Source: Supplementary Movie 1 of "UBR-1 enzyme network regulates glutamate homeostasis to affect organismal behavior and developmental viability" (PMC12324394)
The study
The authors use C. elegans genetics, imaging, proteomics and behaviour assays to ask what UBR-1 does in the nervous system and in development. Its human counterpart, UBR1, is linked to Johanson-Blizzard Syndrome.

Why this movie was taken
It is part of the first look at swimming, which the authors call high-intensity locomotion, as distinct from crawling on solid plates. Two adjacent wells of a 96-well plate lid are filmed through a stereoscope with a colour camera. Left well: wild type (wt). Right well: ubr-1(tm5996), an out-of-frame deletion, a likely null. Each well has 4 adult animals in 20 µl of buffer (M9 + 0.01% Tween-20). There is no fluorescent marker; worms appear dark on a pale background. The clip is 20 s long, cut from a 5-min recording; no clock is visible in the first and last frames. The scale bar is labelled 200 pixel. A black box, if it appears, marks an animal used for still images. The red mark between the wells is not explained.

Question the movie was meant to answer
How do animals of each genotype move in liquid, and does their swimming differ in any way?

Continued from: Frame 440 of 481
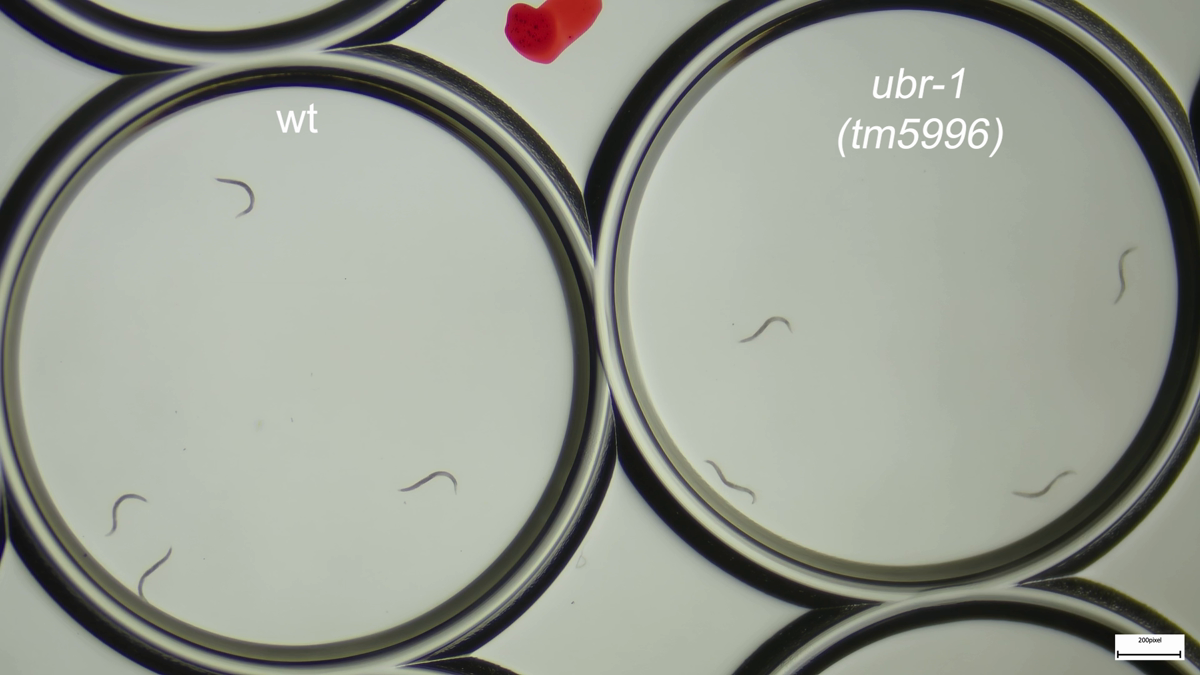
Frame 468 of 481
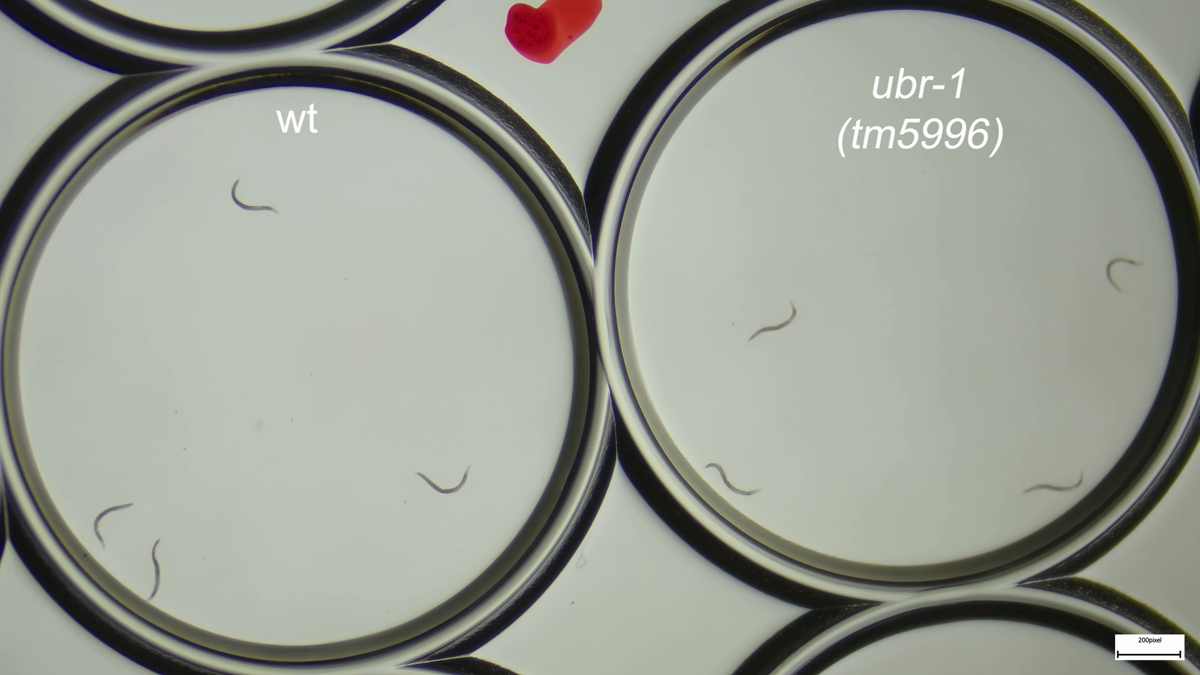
The *ubr-1* animal that had looped still does not swim: its head and tail now act separately. The lower left-hand mutant, beside the wall, swings its head to one side, straightens it and swings it back over about 0.75 s, but neither bend passes to the body. Its mid-body stays nearly straight, and its tail keeps one bend throughout, which slowly deepens. This is not a swimming rhythm with weak strokes. Head motor neurons are alternating while forward relay along the body is probably disengaged; the growing tail bend could be a fault of posterior drive or the start of a reversal, and the nearby wall may also restrict movement.

The upper left-hand mutant needs 0.8–0.9 s and the lowest about 0.75 s. The one nearest the far wall switches sides, then holds and tightens one C for nearly 0.4 s; its release is unseen, so this could be a turn or another slow handover. Three wild-type worms take 0.6–0.7 s, but the one by the wall needs nearly 0.8 s. Single stroke periods thus still overlap between genotypes.

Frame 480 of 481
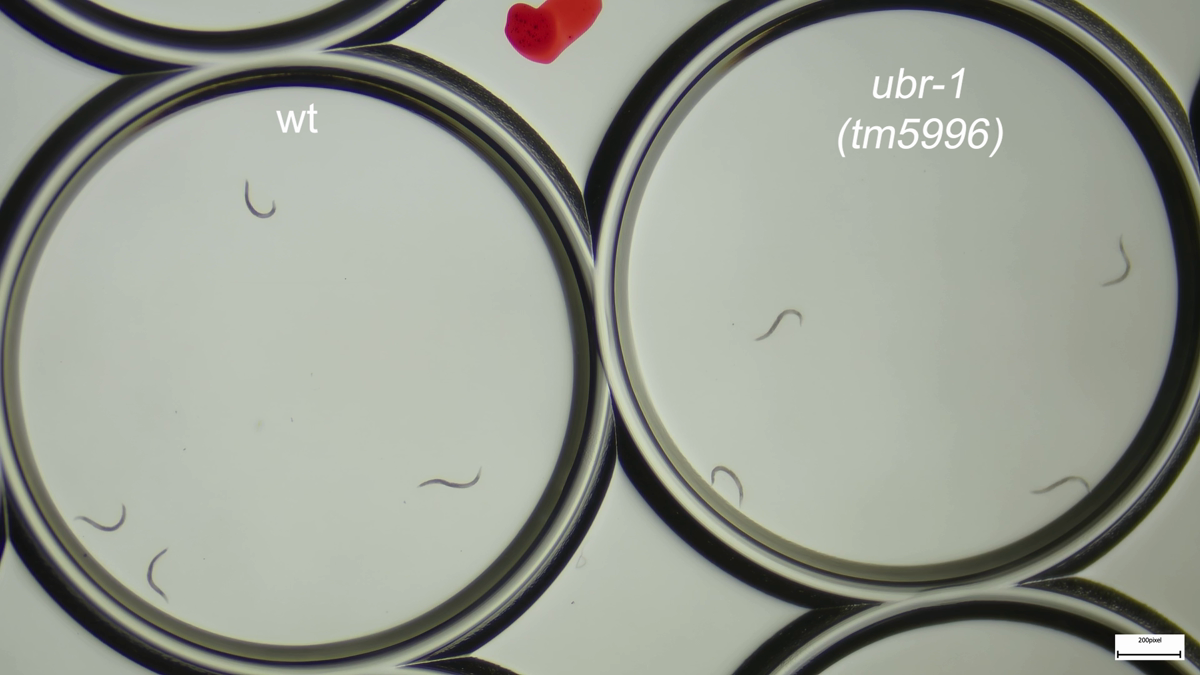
The stalled *ubr-1* animal forms a deep bend at its tail, not its head. In the lower left-hand mutant the tail bend tightens into a hook and spreads toward mid-body within about half a second, while the head adds little. A bend growing forward from the tail looks like the start of backward swimming, but the clip stops before any clear tail-first travel, so a held tail posture remains possible.

The mutant nearest the far wall opens its tightened C within about 0.1 s and then bends the opposite way, so that hold lasted only about half a second. The other two mutants also switch sides. All four wild-type worms keep alternating, and one of the close pair curls nearly closed and starts opening within about 0.1 s.

Over these 20 s, every ubr-1 worm could swim forward, but more slowly: the typical cycle was 0.75–0.83 s in each mutant and 0.62–0.67 s in each wild-type worm. Mutant bends also took longer to run from head to tail, about 0.3 s against 0.2 s over the same stretch of body, and faded more toward the tail. One mutant reversed with very slow bends. Slow handover between sides and weak relay along the body would explain this, but four animals per well and posture alone cannot prove it.

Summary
Each worm swims forward by alternating dorsal and ventral muscle contraction, starting each bend at the head and passing it to the tail. Over 20 s the typical cycle was 0.62–0.67 s in each wild-type worm and 0.75–0.83 s in each *ubr-1* worm. Mutant bends took about 0.3 s, against 0.2 s, to cover the same stretch of body, and mutants progressed at roughly 0.09–0.12 body lengths per second, against 0.15–0.20.

Two mutants repeatedly curled their heads, to the same side, in the first 5 s, with cycles near 1.5 s, then swam more regularly. The upper left-hand mutant stopped at about 5.5 s and swam backward from about 6 s, its bends running from tail to head with a cycle of nearly 3 s. Its head then curled into a loop for over a second (11–12.5 s), and it left along a new course at a normal pace for its genotype. Its lower neighbour looped its head at about 12 and 17 s; after the second loop it did not resume swimming, and a deep bend grew at its tail. Wild-type deep curls usually opened within about 0.2 s, but one stayed coiled for at least 0.6 s (4–5 s) and was slow to restart.

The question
The movie largely answers it. Both genotypes swim, but the mutants beat more slowly, pass bends along the body more slowly and advance less. Their bends also fade more toward the tail: during forward swimming, posterior bending is about 0.45–0.48 of anterior bending, against 0.58–0.63 in wild type. No mutant overlaps a wild-type worm on these per-animal measures, although single strokes do (frames 168, 371). Held bends and coils are less reliable, because wild-type worms also coil and some mutant holds belonged to a reversal. Four worms per well were filmed, they share one recording, and posture cannot identify the faulty cells. Slow dorsal-ventral handover and weak relay along the body are both plausible. In other work, losing GABA transmission slows swimming in both directions (PMC7986531), so weak inhibition is one candidate among several.

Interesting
First, the mutant reversal is strikingly slow. In a second recording of the same assay, two wild-type worms that swam backward cycled in about 1.1–1.4 s, against nearly 3 s here. On plates, *ubr-1* reversals are stiff and last longer, and need UBR-1 in premotor interneurons of the reversal circuit (PMC5931689). Here the bends are deep but slow, so the same circuit may fail in timing when the worm is in liquid. Confidence is moderate that it is a slow reversal, low that it is typical, since it is one event. Many tracked reversals in liquid, with UBR-1 restored in those interneurons, would test it.

Second, the tail bends less in every mutant. Forward relay through posterior motor neurons may be weak, or posterior muscle may respond less. Confidence is moderate for the difference and low for its cause. Calcium imaging of anterior and posterior B-type motor neurons and muscle during swimming would separate these.

Third, after its second loop the lower left-hand mutant moved its head from side to side while its mid-body stayed nearly straight and its tail held one bend. Head and body circuits may uncouple at the switch between forward and backward drive. Confidence is low: one animal, beside a wall. Imaging forward and reversal premotor neurons through such stalls would show whether neither state, or both, is active.

